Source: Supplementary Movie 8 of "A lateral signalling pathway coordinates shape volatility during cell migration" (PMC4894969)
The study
The authors use cultured human breast cancer cells (MDA-MB-231) to ask how Prickle1 (Pk1), a planar cell polarity protein, and Smurf2, an E3 ubiquitin ligase that targets Pk1 for degradation, relate to cell shape and movement. They silence genes with siRNA, film the cells, outline them and measure aspect ratio and speed over time.

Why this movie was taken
It compares three siRNA treatments side by side: control siRNA (left), siRNA against Pk1 (middle), siRNA against Smurf2 (right); red labels at lower right of each panel. 72 h after transfection, cells seeded at low density were given active conditioned medium (ACM) from fibroblast L cells, used to stimulate migration. Phase contrast, no fluorescent marker. Imaging began 1 h after seeding and treatment; 18 frames, 60 min apart by the caption (the general methods say 2 images per hour for 18 h). Each panel has a scale bar at lower left; its value is not readable here.

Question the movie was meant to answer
Do cell shape, its changes over time, and cell movement differ between the three treatments, and if so how?

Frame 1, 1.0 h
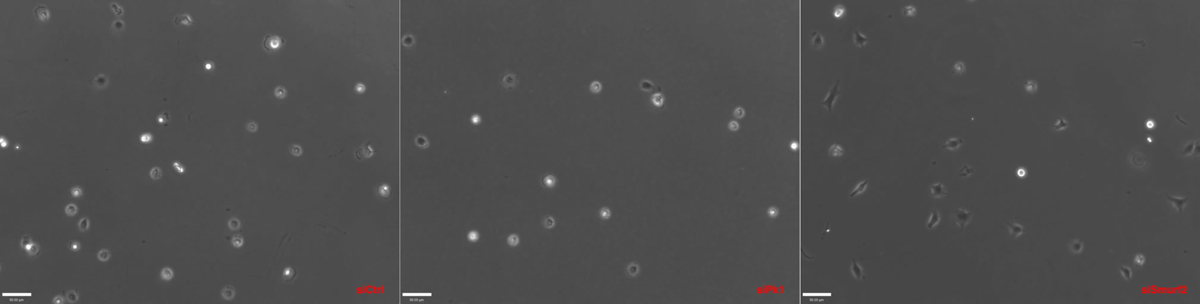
MDA-MB-231 cells are mesenchymal-like breast cancer cells that migrate individually: after settling, integrins grip the substrate, actin polymerisation spreads the edge, and actomyosin contraction then breaks the symmetry into a protruding front and a retracting rear. In earlier work, fibroblast-conditioned medium drove this motility through Wnt–planar cell polarity signalling, with core proteins such as Pk1 segregating to particular regions of the cortex. Smurf2 targets Pk1 for degradation, so the treatments should leave Pk1 normal, depleted or, probably, in excess. The movie asks how that changes the way cells acquire, hold and switch an elongated shape, and how far they travel.

One hour after seeding, most control and Pk1-depleted cells are still attaching. They are round, and many are thick enough to refract brightly; the control close-up shows ring-like cells that have probably begun to flatten symmetrically, and one slightly oval cell. Many Smurf2-depleted cells are already flat, phase-dark and angular or spindle-shaped, though a few remain round. Smurf2 loss may therefore speed spreading and symmetry breaking, perhaps through excess Pk1, but a small difference in settling time between wells could produce the same head start. One frame says nothing yet about migration.

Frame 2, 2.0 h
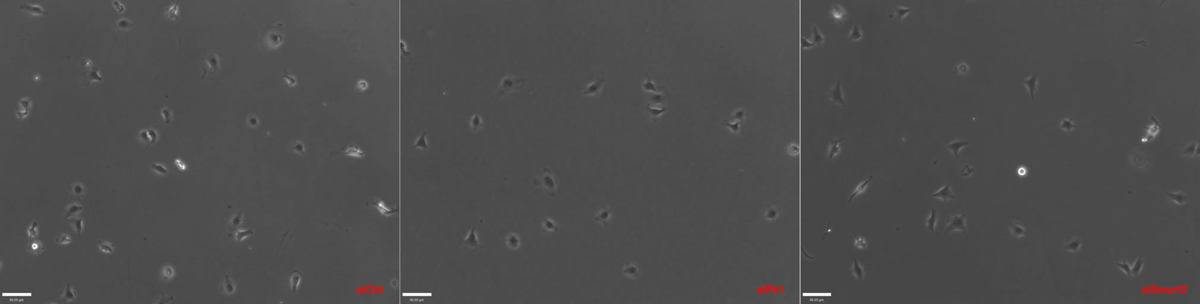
Control and Pk1-depleted cells have now moved from attachment into spreading and early symmetry breaking. In the control close-up, most of the ring-like cells of an hour ago have become flat triangles, spindles or irregular shapes with short points, though one stays round and dark and another still has a bright, thick centre. Rac- and Arp2/3-driven protrusion on new adhesions, with myosin II drawing in the edge between them, would produce such corners.

Pk1-depleted cells lose their bright rounded profiles at least as quickly, so Pk1 knockdown does not visibly block adhesion, flattening or the first corners; many remain compact, with little elongation. One bright Pk1-depleted cell is replaced by two flat ones, either a division finishing or two stacked cells spreading apart; a bright oval control cell likewise becomes two lobes.

Smurf2-depleted cells change less because most had already spread, and one bright round cell stays unspread. Another, absent an hour ago, now sits rounded on the substrate, so cells are still settling in this well. The head start has therefore narrowed, which fits either faster spreading or earlier settling.

Most cells that can be matched remain near where they landed, so reshaping so far exceeds migration in all three treatments.

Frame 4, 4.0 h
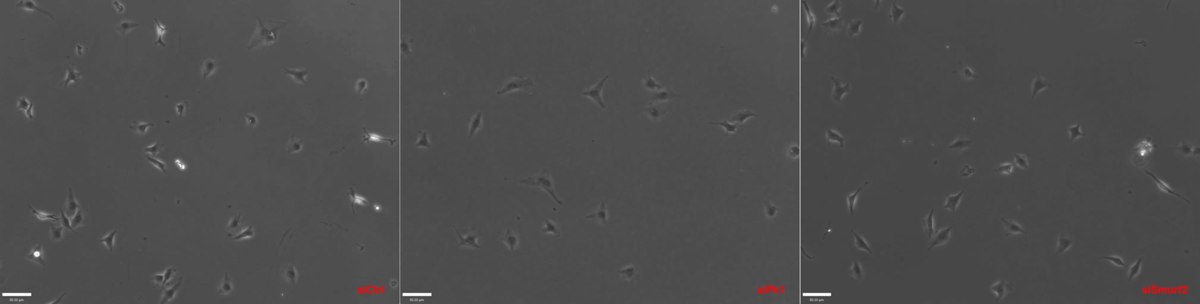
Many cells now go beyond the first corners to form longer protrusions, with displacement still modest. Pk1-depleted cells do this too: one grows a long tapering process, and a neighbour pulls into three arms while its body stays put. Pk1 knockdown therefore does not prevent protrusion. Arms competing without one winning, probably under weakly coordinated Rac and Rho activity, would reshape a cell without carrying it far.

Smurf2-depleted cells vary: one near the edge stretches from a short wedge into a thin bipolar spindle, while another keeps several points and barely moves. Smurf2 loss thus permits marked elongation but does not impose it on every cell. The cell that had just settled, rounded, at 2 h was a spindle by 3 h; a newly landed cell can thus break symmetry within about an hour. Control cells also switch among spindles, triangles and compact forms, and some shift relative to neighbours.

The bright Smurf2-depleted cell that stayed unspread was probably mitotic: it went from round to oval and is replaced by two adjacent, flattening cells. Two control cells probably divided as well, one bright two-lobed body giving two flat cells and the earlier two-lobed cell separating into a pair. Mitotic rounding can therefore lower aspect ratio temporarily, independently of polarity.

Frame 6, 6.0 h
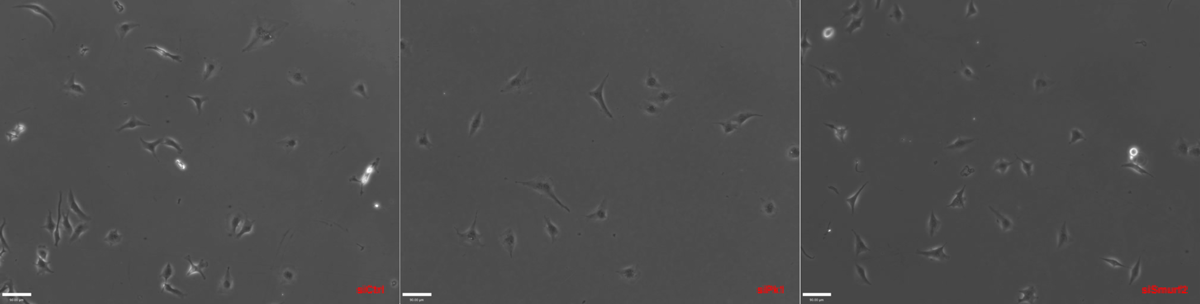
Cells in all three treatments keep remodelling, but how far this carries them differs. Two thick, bright control cells with forked processes swing round, shift by roughly a body length per hour and meet end to end, while flat neighbours barely move; one of these loses its points and becomes compact. Another control cell goes from elongated to multipolar and back to a spindle on a new axis, probably as it dismantles one front and builds another.

Pk1-depleted cells mostly stay put. The three-armed cell keeps two arms and nearly loses the third, so its competition is resolving, contrary to my earlier picture, yet its body hardly moves. A neighbour remains a long spindle in place. Elongation without displacement suggests that front protrusion and rear release are poorly coupled.

Among Smurf2-depleted cells, the long spindle shortens as it advances, consistent with rear retraction, while others lengthen or branch nearly in place. One flat cell rounds up brightly, probably for mitosis. Uneven motility among controls still makes comparisons of mean speed tentative.

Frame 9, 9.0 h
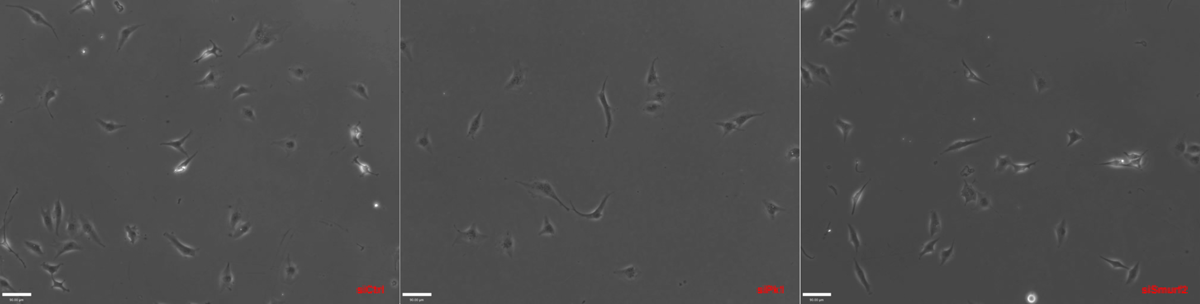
Directional travel now separates the treatments more clearly. Several control cells keep one heading for three hours and cover more than a body length, so their fronts persist and their rears release. The end-to-end control pair pulls apart with forked fronts facing outward, keeps a thinning tether, then separates into two compact cells. These cells landed more than a body length apart and met only by migrating together, so they are not sisters finishing a division in view; parting after collision fits contact repulsion, with the tether as a lingering adhesion or retraction fibre.

Pk1-depleted cells still remodel in place. The formerly three-armed cell finishes as a smooth, longer spindle, and a compact neighbour sends a curved process to the long spindle's tip, touching or nearly touching it, with little movement of either body. Polarity in shape thus forms without Pk1, but probably fails to organise rear release.

Smurf2-depleted cells mostly shift modestly; one central spindle lengthens markedly. The cell that had rounded at 6 h divides by 8 h, a multipolar cell rounds up and yields two flattening daughters within two hours, and the bright cell beside a spindle also appears to divide. With a control division too, mitosis resets shape without being treatment-specific.

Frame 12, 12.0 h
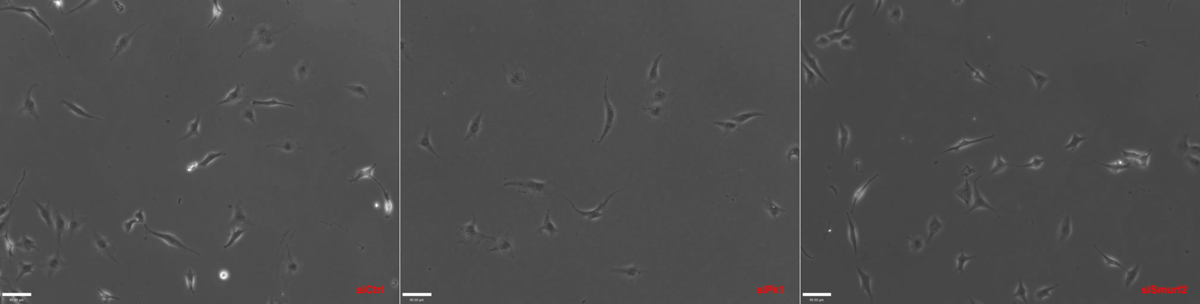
Control cells keep pairing shape change with travel, so their polarity probably coordinates traction at the front with release at the back. One keeps a straight course for more than a body length; another turns from compact to a long spindle as it moves. The pair that had separated stays apart for an hour, one cell spreading a broad lamella, then makes a new contact: the cells are joined by a thin tether again. Any repulsion between them was therefore transient, and collision does not commit them to opposite headings.

Pk1-depleted cells remain largely stationary, but the long spindle withdraws its tip from its curved neighbour, shifts modestly away and settles on a new axis. Retraction is therefore possible without Pk1. The spindle that came from the three-armed cell does something different: its thick body glides roughly 50 µm toward one end while the tip behind it stays in place and the tip ahead barely advances. The body can thus be pulled forward without the cell leaving its site, as expected if old adhesions at the rear are slow to let go. Another cell loses its points and becomes compact in place.

Smurf2-depleted cells mostly reshape with modest displacement; the central spindle holds its length almost on the spot. A round cell at the lower edge splits into two daughters that flatten within an hour. Controls also round up, one apparently dividing, so mitosis again confounds shape across treatments.

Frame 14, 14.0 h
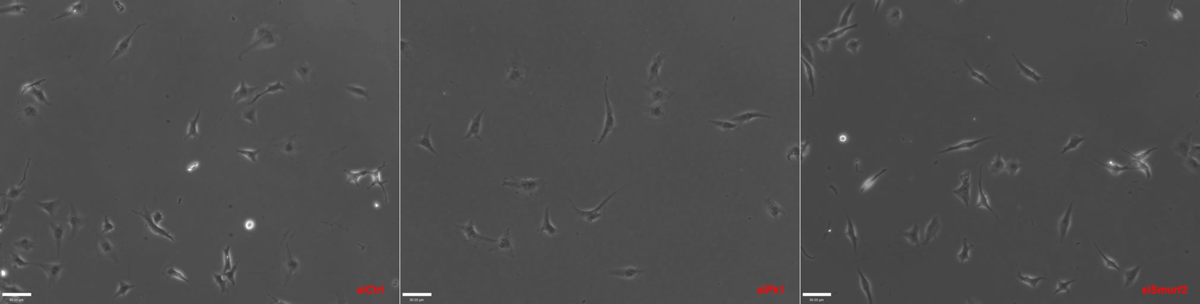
Control cells turn shape over fastest, building and dismantling fronts within an hour or two. One compact cell stretches into a long spindle and shortens again; another travels about a body length before becoming three-pointed. The tethered pair draws its bodies together, then both cells become multipolar while still joined, probably as tension in the bridge and competing protrusions stall net travel.

Pk1-depleted cells barely change outline. The long spindles and their neighbours hold their axes, one small spindle gains corners in place, and the spindle with the gliding body creeps only about 20 µm further between tips that stay put. That stability argues that Pk1 loss slows front turnover as well as travel, not the ability to elongate.

Smurf2-depleted cells still remodel: two triangular cells narrow into spindles, one shifting modestly, and a cell withdraws its process while moving up against its neighbour. The central spindle stays put.

A Smurf2-depleted spindle rounds up, probably for mitosis. In the controls, the round cell apparently gives two daughters, then a neighbour rounds up.

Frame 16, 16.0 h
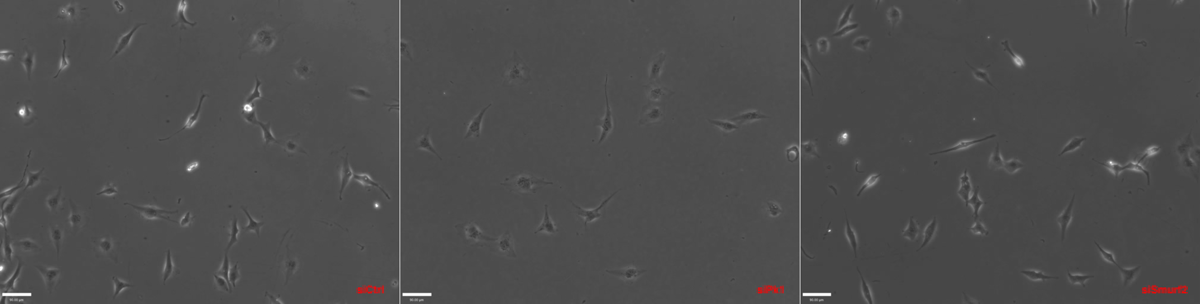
Control cells keep rebuilding polarity quickly, including after division. One round cell becomes two small, ruffled daughters within an hour; an hour later they have separated into a spindle and a three-pointed cell, so new fronts form soon after mitosis. The tethered pair resolves its competing protrusions: both cells narrow into spindles on different axes while still touching, which suggests that contact does not prevent repolarisation. A three-pointed cell reaches toward a flat neighbour, then swings round between it and a cluster where another cell rounds up.

Pk1-depleted cells again stay in place, but some still reshape: one narrows into a spindle, and another draws in the process on one side while growing a new one on the opposite side, reversing its polarity in shape without moving off. Front turnover is therefore slower, not absent, and still yields little travel.

Smurf2-depleted cells remain mixed. The central spindle lengthens nearly in place while another shifts and shortens. A cell that had narrowed from a triangle rounds up brightly and within an hour is replaced by two flat, pointed cells, a clear division. The other round cell becomes bright and irregular without clear daughters, so my mitosis reading for it is uncertain; it may be dying.

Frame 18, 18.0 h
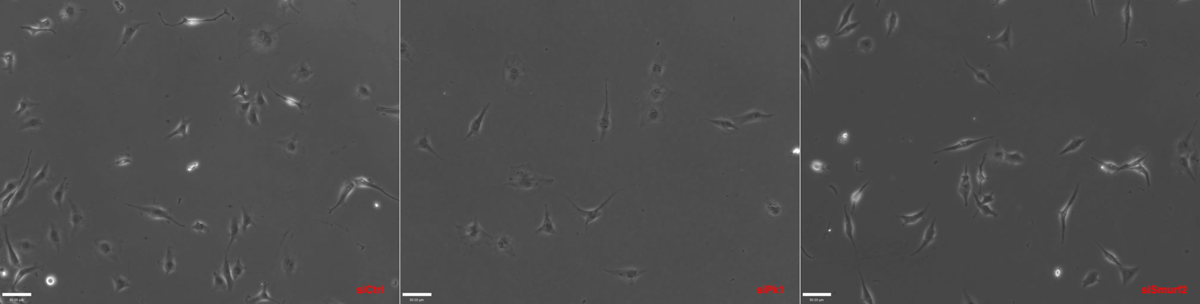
Control cells still convert changes of shape into movement. In the cluster, the rounded cell probably divided, since within an hour more flat, pointed cells occupy its place. Meanwhile the three-pointed neighbour breaks away as a thick spindle with a long tail trailing toward the cluster, as expected if one front wins and the rear is slow to release. Another long control spindle shortens into a compact three-pointed cell within an hour, and the tethered pair stays joined.

Most Pk1-depleted cells hold their position and axis. One keeps its new process and adds a broad, irregular edge in place, so protrusion continues without productive polarity. A cell at the field edge, its outline loosening since 16 h, ends as a bright rounded body; mitosis, detachment or death are all possible.

Smurf2-depleted cells remain mixed: one elongates further, the central spindle shortens slightly, and a thick tailed cell flattens into a triangle. Two others round up. One of them is a daughter of the division at the lower edge about eight hours ago, too soon for another mitosis, so it is more likely detaching or dying, as is probably the persistently bright cell that still gives no daughters.

Overall, Pk1 loss appears to uncouple shape from travel more than abolish elongation. Smurf2-depleted cells keep reshaping and shifting, but their movements add up to less net displacement than in controls.

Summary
MDA-MB-231 cells migrate by attaching, spreading, breaking symmetry, then coupling protrusion at the front to release at the rear. At 1 h most control and Pk1-depleted cells were round, while many Smurf2-depleted cells were already flat. By 2–4 h all three treatments had produced corners and processes, so Pk1 knockdown did not visibly block adhesion, spreading or protrusion.

From about 6–9 h the treatments diverged. Control cells rebuilt fronts within an hour or two, and several travelled more than a body length. Pk1-depleted cells kept recognisable places to 18 h. One three-armed cell resolved into a long spindle by 9 h; its thick body then glided some 80 µm by 16 h while its rear tip stayed put and its front tip hardly advanced. Smurf2-depleted cells mixed modest net displacement with marked elongation, including a central spindle that held its place from 9 to 18 h. Mitotic rounding repeatedly reset shape in control and Smurf2-depleted cells. Weakened coupling of front to rear could explain movement failing despite elongation. The companion paxillin movies fit this: adhesions keep their positions longer in the Pk1-depleted cell than in the control, though with one cell each. This label-free movie itself shows neither forces nor protein location.

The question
Yes for Pk1, partly for Smurf2. Taking the scale bar as 90 µm, as in the companion movie, cells tracked from 3 to 18 h move at a median of about 5 µm/h after Pk1 loss, against 11–17 in controls, depending on how the centre is defined, and about 12 after Smurf2 loss. Net displacement per hour is about 2, 7 and 4 µm. Pk1-depleted cells are about as elongated as controls on average but change aspect ratio least from hour to hour, clearly so with one way of outlining cells and weakly with another; the 9, 14 and 18 h frames show this best. Smurf2-depleted cells look flat early (1 h), and many become or stay spindles (9–18 h); they come out more elongated than controls with only one of the two outlines. Their lower net displacement is suggestive, because controls vary widely. Single fields, only 18 Pk1-depleted cells, unequal density, divisions and possible settling differences confound comparison, and knockdown efficiency is not visible.

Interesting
First, Pk1-depleted cells show no clear division after 2 h and stay at 18 cells, while about seven control and six Smurf2-depleted cells divide. One bright Pk1-depleted cell became two between 1 and 2 h, perhaps by division, so Pk1 loss may slow rather than block the cell cycle, or the small field may miss events. Confidence is low to moderate. Count mitoses over 48 h with a FUCCI reporter, using independent siRNAs and Pk1 rescue.

Second, Smurf2-depleted cells are flat by 1 h. Stabilised Pk1 or another Smurf2 target might speed adhesion and spreading. Earlier settling is at least as likely: in the companion movie many ACM-treated cells, with no siRNA mentioned, are also spread at 1 h, and here a late-landing Smurf2-depleted cell starts round like any other. Film from the moment of plating, and test whether co-depleting Pk1 removes the head start.

Third, two control cells that landed well apart meet at 6 h, part by 9 h, stay apart for about an hour, then make contact again by 11 h and remain joined to 18 h while both repolarise. They are not sisters from a division in this movie. Repulsion seems to act at the first encounter but not the second; I am unsure whether a cadherin-like adhesion or simply mechanical snagging holds them. Label membrane and cadherins, then cut the tether by laser to see whether travel resumes.

